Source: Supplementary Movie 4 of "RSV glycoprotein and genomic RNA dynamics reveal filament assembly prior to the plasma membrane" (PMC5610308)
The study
The authors label the RSV surface glycoprotein G in living infected cells with a fluorescent lectin, soybean agglutinin (SBA), film the labelled structures by spinning disk confocal microscopy, and use drugs to test whether the cytoskeleton and molecular motors play a part in their behaviour.

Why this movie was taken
It is the drug-treated half of a before-and-after pair; Supplementary Movie 3 shows the condition before nocodazole. Vero cells (green monkey kidney) were infected with RSV A2 at an MOI of 1. At 12 h post-infection they were labelled with SBA-Alexa Fluor 488, left for 1 h to take up the label, imaged briefly, then treated with nocodazole, which depolymerises microtubules (methods: 4 µM for 90 min), and imaged again. A single panel labelled "With Nocodazole" shows one channel in grey; bright signal is SBA-labelled RSV G. Imaged at 9 Hz and played in real time; 238 frames. No clock or scale bar is visible in the frames supplied.

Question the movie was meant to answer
What do the SBA-labelled structures look like, and how do their position and shape behave over time, when microtubules are disrupted?

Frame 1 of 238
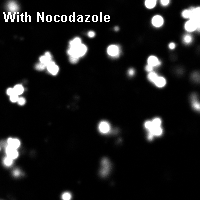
The system is the traffic of RSV attachment glycoprotein G in living Vero cells. G is made in the ER, heavily O-glycosylated in the Golgi and sent to the plasma membrane, where virions and filaments carry it. SBA binds terminal GalNAc, so lectin added outside marks exposed G. During the hour of uptake, cells can internalise labelled G into endosomes, although some label may remain at the surface. In other cells, dynein and kinesins carry endosomes along microtubules and also pull on their membranes, shaping tubules and spacing the compartments. Nocodazole depolymerises these tracks, so this movie asks which shapes and motions of G-bearing structures need them.

After treatment, G is concentrated in discrete, rounded bodies, some single and many packed in small clusters of about three to six, with little signal between them. This suggests endosomal vesicles that have gathered or stuck together, but clumped virus or surface patches could look similar, and saturated signal hides whether G lies in the membrane or the lumen. I see no clear long filaments; a few dimmer, elongated bodies are probably out of focus. One frame cannot show whether these structures move, or whether the drug caused the clustering; that needs the later frames and the untreated movie.

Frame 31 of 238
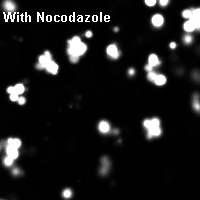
Over about 3 s the G-bearing structures stay where they are and keep their shapes, as expected if they have lost the tracks for long-range transport. No body travels as far as its own width: the most mobile singles creep by a fraction of a diameter, and the clusters shift slightly in differing directions, so drift of the whole cell or stage cannot explain all of it. In other cells, motor-driven endosomes commonly cover a micrometre or more in this time, though without a scale bar I cannot compare speeds directly.

Clusters keep their members, with only small internal rearrangements, suggesting that neighbours are tethered or confined together. Beside one rounded body, a dimmer partner shifts around its edge and brightens, probably by rolling or moving into focus; I see no fusion. No tubules extend. The residual jostling probably reflects thermal motion plus cytoplasmic or actin-driven forces, but only the untreated movie can show what microtubules normally contribute.

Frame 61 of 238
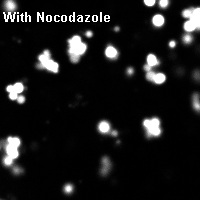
Over another 3 s or so, the G-bearing bodies remain confined, which strengthens the case that microtubule-based transport has been lost. The most mobile, an isolated single, moves only about half its width, most of it in the last second, while dimming and blurring, so it is probably also leaving the focal plane. So short a step fits diffusion or a local push better than the long run a motor would typically give.

Several clusters shift slightly the same way, including a string of four or so bodies whose oblong upper member also starts to turn, while another cluster hardly moves. Each bright cluster therefore behaves as a loosely tethered unit, perhaps carried by local cytoplasm, cortical actin or the plasma membrane if some bodies sit there. None splits or gains a member.

In the closely paired bodies, the brighter one slides over its dimmer partner, leaving only a faint rim exposed, which fits the two moving past each other better than fusion. In a group of very faint spots, one moves clear of the rest by about its own width, so the most weakly labelled, probably smallest carriers seem the least held. No G-bearing tubule or filament extends.

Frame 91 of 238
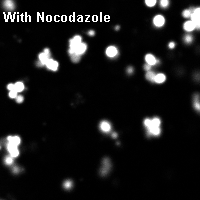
The G-bearing bodies stay confined for another 3 s or so, and in the string of four or so bodies the oblong upper member turns by about 30° while staying attached. This argues that the members are separate bodies on flexible contacts rather than one fused compartment. In another cluster, an end body stands slightly farther from its neighbours without leaving. In an elongated cluster a waist seems to deepen between the two main lobes, but label signal is fading slowly, so that gap may be unmasked rather than opened.

An isolated single moves somewhat less than half its width in small steps, with no long run. Several clusters shift slightly the same way, while a small single elsewhere moves the opposite way, so slow cytoplasmic or cortical movement probably combines with local jostling. Among the very faint spots, the one that had moved clear rejoins its group, so contacts there are reversible. I see no clear G-bearing tubule growing, which fits the loss of microtubule-based pulling but needs the untreated comparison.

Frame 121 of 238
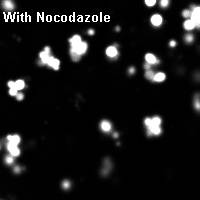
The G-bearing bodies remain confined, now about 13 s into the movie, and their small movements still look local. The compact four-body cluster shifts by roughly a quarter of one member's width with its arrangement intact, which supports the idea that its members are held together. Two well-separated singles creep the opposite way sideways to several of the other bodies, so stage drift alone cannot explain the motion. None makes a directed run.

Beside one large, rounded body, a dim partner emerges at the edge from about midway through the interval and stays there. It has probably slid around its neighbour or tilted into focus; I see no budding neck, so fission is less likely. The end body of the elongated cluster stands out a little more but does not leave. The oblong upper body of the string turns a little farther, then starts to turn back, as a loosely pivoting body would.

The group of very faint spots reshapes far more than the bright clusters do: within about 2 s, around the first half of the interval, it bends from a slanting row into a short, crooked chain. These are probably smaller, weakly labelled carriers that diffuse more easily, although a thin, flexible strand of G-bearing membrane could look similar.

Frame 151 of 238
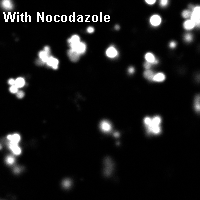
The G-bearing bodies remain confined, and their pairings look reversible, as expected of separate compartments jostling against one another. The dim partner that had appeared beside the large, rounded body slips almost wholly out of sight again, leaving only a slight bump, so it probably shifted behind its neighbour. This makes fission still less likely. In a nearby cluster, a dimmer, rounded member becomes more exposed beneath brighter ones from about the middle of the interval, probably by sliding or tilting, and it stays attached.

The compact four-body cluster again shifts by about a quarter of its largest member's width. The gaps between its members look clearer, but the spacing between their centres hardly changes, so fading of the label explains the gaps better than stretching, and this cluster moves as a rather stiff unit. Two small singles elsewhere creep in opposite directions, again pointing to local forces beyond any drift. Another single blurs and dims almost in place, probably through axial movement. No G-bearing body makes a directed run or extends a tubule.

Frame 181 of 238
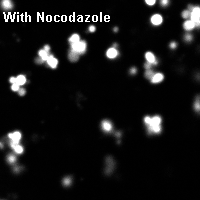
The G-bearing bodies remain confined 20 s into the movie, and their contacts keep opening and closing without any member leaving. The dim partner of the large, rounded body re-emerges at the same edge about midway through the interval. This repeated hiding and showing fits a small neighbour held against it, rocking or moving in depth, better than budding.

In the cluster at the cell region nearest the four-body group, the bridge between the upper pair and the lower body thins and dims, so the lower body stands out but stays linked. An end bump on the elongated cluster does the reverse, blending back into its neighbour. Elsewhere, an oblong body turns slightly against its dimmer partner, probably by pivoting at a shared contact.

The four-body group shifts by about a quarter of its largest member's width with its order intact, and the cluster nearby moves a similar way, suggesting a shared local push, probably cytoplasmic or cortical. Two small singles creep in opposite directions. I see no directed run or G-bearing tubule.

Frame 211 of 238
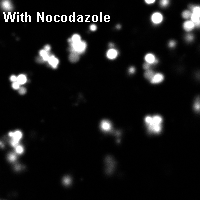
The G-bearing bodies stay confined at about 23 s, but one pair now shows its members pivoting around each other. The dim partner of the large, rounded body swings around its edge, mostly within about a second midway through the interval, then stays on the other side. This favours a separate neighbour sliding along a flexible contact over a fixed bud.

In the chain nearby, the oblong upper body becomes nearly round, mainly late in the interval, while its dimmer neighbours stay attached. It is probably an elongated body turning end-on, or two overlapping bodies lining up in depth. True rounding or fusion is possible, but saturated signal hides any internal boundary.

A faint single shifts by somewhat more than half its width, jittering back and forth as it goes, while others move sideways in the opposite direction, so local forces still act beyond any shared drift. The four-body group shifts only slightly and keeps its order. I see no directed run, tubule extension or cluster splitting.

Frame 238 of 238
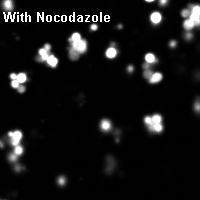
The G-bearing bodies end the 26 s movie still confined, and one crowded group now shows its members more clearly as separate units. In the blocky cluster, gaps deepen between three bright lobes early in the interval and remain, as the lower lobe moves slightly outward without leaving. So quick a change, with movement, fits a flexible contact between distinct compartments better than fusion, though tilting could contribute. In another large cluster, a faint line appears across the saturated core, hinting at two bodies, but steady fading of the label could have unmasked a boundary that was there all along. A dim, rounded member tucks closer underneath.

The fastest single creeps about three quarters of its width to one side, steadily and without a burst, while sharpening slightly; two small singles edge the opposite way. Slow cytoplasmic or cortical flow would fit better than a motor run.

Throughout the movie, I see no directed run, tubule extension, or clear fusion or fission. This agrees with microtubules normally supporting transport and elongation of G-bearing structures, but attributing the loss to nocodazole needs the pre-treatment movie.

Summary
RSV G is glycosylated in the secretory pathway and displayed at the plasma membrane, where SBA can bind it. During the 1 h uptake, the cell probably internalises some labelled G into endosomes. Motors would normally move and pull on such compartments along microtubules, and nocodazole removes those tracks.

From 0 s, G sits in rounded bodies, alone or in clusters. By 7 s they had only crept and jostled. Between about 3 and 12 s an oblong member of one string turned by roughly 80° while attached, then turned partly back. At 13 s clusters kept their members, a dim partner showed beside one large body, and a group of very faint spots had bent into a crooked chain. Between 20 and 23 s the partner swung around its neighbour's edge, as a separate, flexibly attached body would.

By 26 s slow creep had added up: the four-body cluster had moved slightly more than its largest member's width and one single about one and three quarters of its starting width, mostly in a common direction but by differing amounts. Drift, cell movement or cytoplasmic flow could do this. I saw no directed run, tubule extension, clear fusion or clear fission.

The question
With microtubules disrupted, G-bearing structures are mainly rounded bodies, many clustered, that jostle and creep without directed runs. Most keep their shape; the oblong body that became nearly round by frame 211 and stayed so was probably turning end-on. Frames 1, 61, 121, 181 and 238 show persistent clusters and slow displacement.

The contrast with Supplementary Movie 3, before the drug, is large. There, elongated structures extend, bend and swing within seconds, one reaching about three widths of the round body beside it, and about a third of automatically tracked objects move more than 8 pixels in a second; none of 75 tracks does here. Crowding probably inflates the untreated figure, but the extensions are plain to see. The supplement identifies such extending structures as RSV filaments. This supports a need for microtubules in their movement and extension. Related work agrees on transport: nocodazole abolished almost all rapid, directed movement of RSV ribonucleoproteins (PMC9262236).

The pair still compares single fields, with at least 90 min of treatment between them and no vehicle control. Larger, more clustered bodies after treatment could therefore reflect time or choice of field. Neither movie identifies the bodies as endosomes, virions or surface patches.

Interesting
1. Cluster members stay together for 26 s, but contacts differ. The four-body cluster keeps its spacing almost unchanged as it travels, while other members pivot and slide. Tethering proteins, lectin cross-linking (SBA is multivalent) or crowding could hold them. I am confident of the persistence, not the cause. Monovalent G labels and endosomal markers in 3D would test it. Signal falls by about a quarter, so many gaps that seem to open in saturated clusters are probably unmasked by bleaching or defocus.

2. Movement is uneven. Neighbouring clusters move together, farther than bodies elsewhere, while one large single moves slightly the opposite way; the very faint spots separate, rejoin and bend more than the bright clusters. Actomyosin flow or cell movement could add to drift, and smaller carriers would diffuse more easily. I am moderately sure. Track bodies against fixed beads, with and without latrunculin or blebbistatin.

3. In HEp-2 cells, RSV filaments still formed at the surface with nocodazole (PMC3396619), yet none extends here. Microtubules may drive extension of internalised, G-bearing structures without being needed for surface assembly, or the difference may lie in cell type and timing. This is tentative. Marking surface and internal G separately, with drug washout, would distinguish them.

